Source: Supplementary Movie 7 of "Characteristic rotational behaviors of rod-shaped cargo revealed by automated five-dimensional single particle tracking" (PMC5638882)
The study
The authors follow the position and orientation of single transferrin-coated gold nanorods (mostly 40 × 80 nm) in living A549 human lung cancer cells, to study how such cargo behaves during its interaction with the cell, including clathrin-mediated endocytosis and intracellular transport. Cells were transfected to express EYFP-clathrin.

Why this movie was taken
It is one of several clips following the same nanorod. It is in DIC mode only, a single grayscale panel, so clathrin fluorescence is not shown. In DIC a nanorod is a diffraction-limited spot with bright and dark parts on a gray background; their intensities depend on the rod's orientation, so a change from bright to dark can mean rotation. Cell features are visible too, and some also look like bright/dark spots; a feature near the tracked rod keeps constant contrast. No label in the frames says which spot is the nanorod. There is no clock or scale bar; the frame interval of this clip is not stated (a related clip was acquired at 32 frames per second). 200 frames.

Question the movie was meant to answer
Do the nanorod's position and its bright/dark appearance change during the clip, and if so, how and when?

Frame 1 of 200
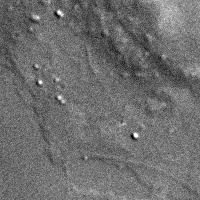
A living A549 lung cancer cell is handling a gold nanorod coated with transferrin, which normally binds transferrin receptors at the plasma membrane. From other work, adaptors and clathrin gather such receptors into a pit, dynamin helps cut the vesicle free, and dynein or kinesin can then carry the resulting endosome along microtubules. Each step should constrain the cargo differently, so the rod's position and orientation-dependent contrast probe its attachments. The authors present this clip as active transport of a vesicle that already contains the rod; without the clathrin channel, the frames alone cannot confirm that stage.

Here the cell appears thinly spread, with faint ridges that mark its margin or membrane folds, and thicker, more textured cytoplasm on the opposite side. Several compact bodies lie in the thin region and could be vesicles, lipid droplets or gold particles. The strongest isolated one has paired bright and dark lobes, but in sister clips of this same field it largely keeps that pattern while a smaller spot beside it flickers between bright and dark. The likely rod is therefore the faint spot next to it, and the two-lobed body a refractile organelle that serves as a reference. One frame cannot reveal motion or rotation.

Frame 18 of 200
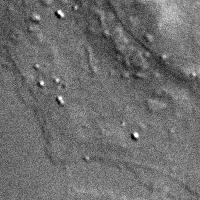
The likely nanorod is rotating fast while staying almost in place, as expected for cargo that is held but free to swivel. The small spot beside the strong two-lobed body is faint at frame 1, strongly bright at frames 2 and 3, mostly dark at frame 4, split into dark and bright lobes at frame 7, bright at frames 10–12, dark-edged at frame 13, bright again at frames 15–17 and faint at frame 18. Several of these changes take a single frame, so the rod turns at least as fast as the camera samples it, and intermediate angles are probably missed. The neighbouring body keeps its bright-dark pattern throughout.

Because this neighbour stays steady, a focus shift, which may explain the slow changes in the ridges and cytoplasm, cannot easily account for the reversals. The rod makes no directed run, arguing against motor transport over this interval. A rod in a paused vesicle, with the rod or the whole vesicle turning, fits the stage the authors assign to the clip; transferrin–receptor bonds holding a rod loosely at the surface would look the same here.

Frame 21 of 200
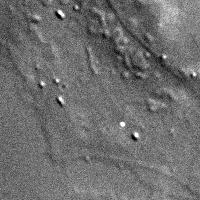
The nanorod is still swivelling freely where it is held, and large reorientations continue to fit within a single frame interval. Its faint spot at frame 18 turns almost wholly dark at frame 19, flips to bright at frame 20, and is strongly and evenly bright at frame 21, while the two-lobed neighbour keeps its contrast. With swings this abrupt, the camera probably misses intermediate angles, so the rod may be turning faster than the sequence suggests.

The spot shifts by less than its own width, which the change in contrast alone could produce, so there is still no sign of motor-driven travel. Nothing suggests that a tight membrane wrap or many bonds have locked its orientation. A paused vesicle and a few flexible transferrin–receptor links both fit. The cytoplasmic granules sharpen markedly over these few frames, probably from a refocus, which would not explain the rod's dark-to-bright reversal beside a steady neighbour.

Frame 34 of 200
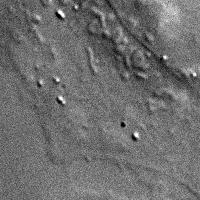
The nanorod keeps turning through a wide range of orientations at its anchorage, so nothing has locked it down. It fades from bright to a weak spot at frame 23, shows bright and dark lobes at frame 24, is strongly bright at frame 25, weakly lobed at frame 27 and nearly invisible at frame 29. From frame 31 to 34 it is strongly bright, almost gone, strongly bright and then wholly dark in successive frames. The near-disappearances therefore last a frame or so and probably reflect tilting toward the optical axis or fast tumbling averaged within an exposure, rather than detachment, because the rod reappears in the same place beside its steady two-lobed neighbour.

The rod still shows no directed run. Meanwhile, in the more distant cluster, one small body shifts slightly and the elongated body again shows a second bright lobe, perhaps two touching vesicles rearranging. The cytoplasm therefore seems locally mobile while the rod stays put. A paused vesicle or a flexible surface tether would both look like this.

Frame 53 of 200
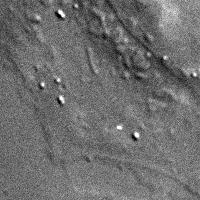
The nanorod is still swivelling, but whatever holds it now seems to be giving way a little. Its dark spot at frames 34 and 35 turns bright by frame 37, fades at frames 39–40, shows bright and dark lobes at frame 42, is strongly bright at frame 44, shows only weak lobes from frame 45 to 48 and is bright from frame 49 to 53, so nothing has lastingly locked its orientation.

Comparing only moments when it is bright, the rod has moved a little over half its own width: first toward the lower ridge by about frame 50, then sideways toward the distant cluster by frame 53. It skirts its two-lobed neighbour rather than leaving it, since the gap between them hardly changes. The shift is more than a contrast change readily explains, and the still neighbour argues against stage drift. The step is too short to call motor transport; a vesicle jostled by its surroundings or briefly tugged would fit, as would surface receptors diffusing with the rod.

In the distant cluster, one body creeps along a different path and the elongated pair turns slightly, suggesting separate local movements rather than one shared flow.

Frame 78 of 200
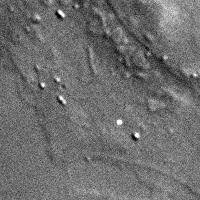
The nanorod has reversed course and is creeping inward, away from the lower ridge and toward the thicker cytoplasm, while still turning fast. It holds place until about frame 60, then shifts along nearly one line to frame 78, covering about one spot width between bright moments, with a clear step after frame 74. Its two-lobed neighbour stays put, so stage drift is unlikely. The rod is steadily bright from frame 53 to 60, then reverses in single frames: dark at 61–63, bright with a dark edge at 64, wholly dark at 65, bright at 66 and 67, dark at 68 and bright again by 70. It is faint at 72 and 75 and strongly bright at frame 78, so its orientation is not locked.

A motor tugging the vesicle, or a vesicle drifting within its surroundings, would fit this, as would receptor-bound cargo diffusing in the membrane or drawn inward by cortical flow. The move is too short to decide.

In the distant cluster, the elongated pair tilts separately, which argues against one shared flow.

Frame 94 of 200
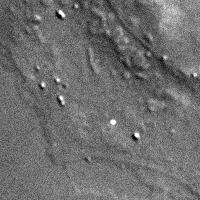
The nanorod has left the neighbourhood of its old anchorage and is gliding sideways, away from the two-lobed neighbour and toward the distant cluster and the nearby cell margin. It dims at frames 79–80 and stays nearly in place while dark at frames 81–83, then turns bright and moves in small successive steps to frame 94, slightly more than one spot width from its frame 78 position. A slight rise and return bend the path, so my earlier reading of an inward course was premature. The steady neighbour again rules against stage drift.

From frame 84 the rod is bright in every frame except frame 92, when it almost vanishes for a single frame. Rapid reversals thus give way to a mostly steady contrast just as travel starts, so its orientation may be varying less, though one short spell does not show locking. Persistent sliding with little back-stepping fits a motor pulling the rod-containing vesicle; membrane or cortical flow could also drag it, and diffusion alone could produce so short a stretch. The cluster's elongated pair merely turns further, so the whole cytoplasm is not streaming this way.

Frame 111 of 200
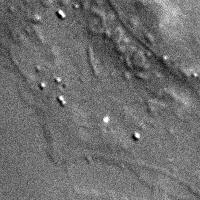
The nanorod keeps travelling away from the two-lobed neighbour and toward the distant cluster, with its contrast still mostly bright. It covers slightly more than one spot width in small, fairly even steps, extending the course of the previous interval at a similar pace. Its orientation departs from the bright state twice, each time briefly: it shows dark and bright lobes only at frame 97, is strongly bright from frame 98 to 106, dims at frames 107–108 and is bright again from 109 to 111. The rod is therefore not rigidly locked, but it no longer makes the frequent reversals it made before the glide.

The longer consistent path makes free diffusion less likely, though it does not exclude it. A motor pulling the rod-containing vesicle would give such steady progress. Flowing membrane or cortex could also drag it, but the two-lobed neighbour stays put and the cluster hardly shifts, so any flow would have to be local; in other cells, actin flow near the edge also usually runs inward, whereas the rod heads toward the margin.

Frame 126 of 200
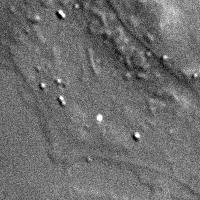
The nanorod keeps gliding away from the two-lobed neighbour toward the distant cluster, and its orientation now appears more restricted. It advances about one spot width in small, fairly even steps, at much the same pace as before, with only a slight dip toward the lower ridge near frame 116 before it comes back. It is strongly bright, with no dark lobe, in every frame from 109 to 126, the longest such run so far. A vesicle held to its track by engaged motors, a tighter wrap or more bonds could each narrow its swings, although saturated brightness could hide small wobbles and turns faster than the exposure would be averaged.

Sustained travel in one overall direction further weakens free diffusion. Motor pulling fits best, and local membrane or cortical flow is not excluded; the steady neighbour excludes stage drift. One small cluster body shifts slightly toward the lower ridge, a different direction from the rod, so the two are not carried by a common stream.

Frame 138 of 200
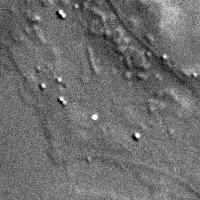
The nanorod continues toward the distant cluster, but it still reorients, so the possible restriction I noted by frame 126 has not become a lasting lock. The rod is strongly bright to frame 130, fades to a weak, uneven spot at frame 132, and is fully bright again from frame 134 to 138 without showing a dark lobe. A brief tilt or a burst of fast turning could cause this, whereas the two-lobed neighbour keeps its contrast, which argues against a focus change.

The rod advances about three-quarters of a spot width, close to its earlier average pace. It steps forward by frame 130, nearly stalls to frame 134, then resumes along the same course. The stall overlaps the dimming, so a short-lived extra attachment or obstacle may have slowed and turned it, though the fading also makes its position less certain. Such pausing fits intermittent motor pulling or uneven cortical flow equally well. In the cluster, the elongated pair turns slightly without following the rod.

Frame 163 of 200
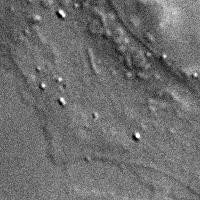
The nanorod's long glide toward the distant cluster has stopped, and once it is at rest the rod begins to turn widely again. It creeps only about a quarter to a third of a spot width further to frame 146, sidesteps by roughly a third of a width toward the thicker cytoplasm between frames 147 and 152, settles back slightly and then hardly moves. The shifted position persists when the rod is bright from frame 152 to 160, so this step is not just a contrast effect, and the steady two-lobed neighbour excludes stage drift.

The rod is strongly bright to frame 150, faint only at frame 151, bright again to frame 160, then weak at frame 161 and split into dark and bright lobes at frames 162 and 163. The steady bright contrast thus outlasts the travel by some frames before ending, which suggests that orientation was restricted during the glide and freed after it. A motor may have detached, met a crossing filament or been opposed by another motor, leaving the vesicle freer to turn; slackening local flow with loose links is an alternative. A stall alone cannot separate these.

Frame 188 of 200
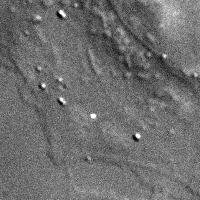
The nanorod has stayed at its new resting place and for a while turns over its full range, flipping as fast as it did before the glide. It is bright from frame 164 to 166, faint at 167, strongly bright at 168, wholly dark at 169 and 170, faint at 171, and mainly dark again by frame 173; at frames 174 and 175 its dark and bright lobes lie on opposite sides from those at frame 163. It then brightens and is strongly bright in every frame from 178 to 188, while the two-lobed neighbour keeps its contrast.

The rod's apparent shift is about a quarter of a spot width, small enough for the lobe changes to account for, and it scarcely moves while bright from frame 178. Translation has therefore ceased while rotation resumed, much as at its first anchorage, so the stop looks like a pause with loose attachment rather than capture by many bonds. A vesicle idling while its motors let go or rebind fits this, as do flexible receptor links. The latest bright spell is too short to show locking.

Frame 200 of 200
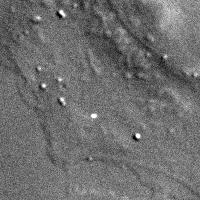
The nanorod stays parked where its glide ended and is mostly bright, but one abrupt reversal shows that it can still turn. It is strongly bright from frame 188 to 194, turns mainly dark with a small bright lobe at frame 195 alone, and is fully bright again from frame 196 to 200, shifting by far less than its own width. The bright spell that began at frame 178 is therefore a preferred orientation rather than a lock: the rod swings far away from it and returns within two frame intervals. Slight changes between a round and an oval outline could be small wobbling, although saturated brightness would hide most of that.

The two-lobed neighbour and the distant cluster also hardly move. Over the clip, the rod swivels fast at an anchorage, glides with its contrast mostly steady, then stops and turns widely again before settling into this interrupted bright state. Interrupted motor transport of a vesicle holding the rod, as the authors describe the clip, fits this sequence best; receptor links carried by local cortical or membrane flow are not excluded by DIC alone, which also cannot show whether clathrin is involved.

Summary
Transferrin on the nanorod should bind receptors on the A549 cell. The authors describe this clip as active transport of a vesicle that already contains the rod. The rod, identified by its behaviour here and in sister clips of the same field, first swivelled almost in place (frames 1–40), often reversing in a single frame. It then shifted slightly toward the lower ridge (to frame 53) and back inward (about 60–78). From about frame 84 to 146 it glided four to five spot widths toward the distant cluster and cell margin, nearly always bright, nearly stalling once (130–135). It sidestepped between 147 and 152 and stayed parked, turning over its full range from 161 to 177, then bright from 178 to 200 except for one reversal at 195.

The "fixed" neighbour shifted by less than half a spot width over the whole clip, together with the rest of the field and roughly opposite to the rod, so drift cannot explain the glide. The steady course fits motor transport of a vesicle best; DIC cannot by itself exclude loosely held receptor-bound cargo carried by local flow.

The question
Yes, both change. The rod's position changes little to frame 40, by short shifts to frame 78, mainly by the glide around frames 84–146, and little after 152; the displacement is between five and six spot widths overall. Its contrast changes state about every second frame up to 83 (for example bright, absent, bright and dark at 31–34; dark at 61–63, 65, 68 and 81–83). From 84 to 160 it is strongly bright in 72 of 77 frames, lobed only at 97, with short dimmings at 92, 107–108, 131–132 and 151. Fast reversals return at 161–177, wholly dark at 169–170 and with lobes reversed between 163 and 175; then it is bright, apart from frame 195.

The movie answers what changes and when clearly. It answers how only partly, because brightness does not give a unique angle, turns faster than a frame are averaged or missed, and no clock gives speed.

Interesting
First, rotation and travel seem coupled: frequent reversals stop almost exactly as the glide begins and resume some 15 frames after it ends. Engaged motors could hold the vesicle, and the rod in it, at a preferred angle to the track. I am fairly sure of the pattern and unsure of the cause, since it is one rod and one run, saturation hides small wobbles, and the rod is also mostly bright while parked at the end. Other work on transferrin-coated rods in U2OS endosomes found the rods tightly anchored, so their turning reported the endosome, but found in-plane turns somewhat larger in runs than in pauses [PMC11304332]. More runs, measured with calibrated angles, would test it.

Second, the glide is probably motor-driven. If this clip also ran at 32 frames per second and the spot is about 0.3 µm wide, the speed is roughly 0.7 µm/s, close to the 0.74 ± 0.42 µm/s measured for such endosomes in U2OS cells [PMC11304332] and well above retrograde actin flow, about 0.05–7 µm/min [PMC2535565], which also runs inward while the rod heads toward the margin. Both inputs are guesses. Labelled microtubules, nocodazole, or kinesin and dynein inhibition would test it.

Third, the near-stall (130–135) and the later sidestep and stop could mark obstacles, extra bonds or microtubule crossings, where such endosomes have been seen to halt [PMC11304332]. I am fairly sure of both movements and unsure of any cause. Simultaneous imaging of microtubules, actin and clathrin could distinguish them.

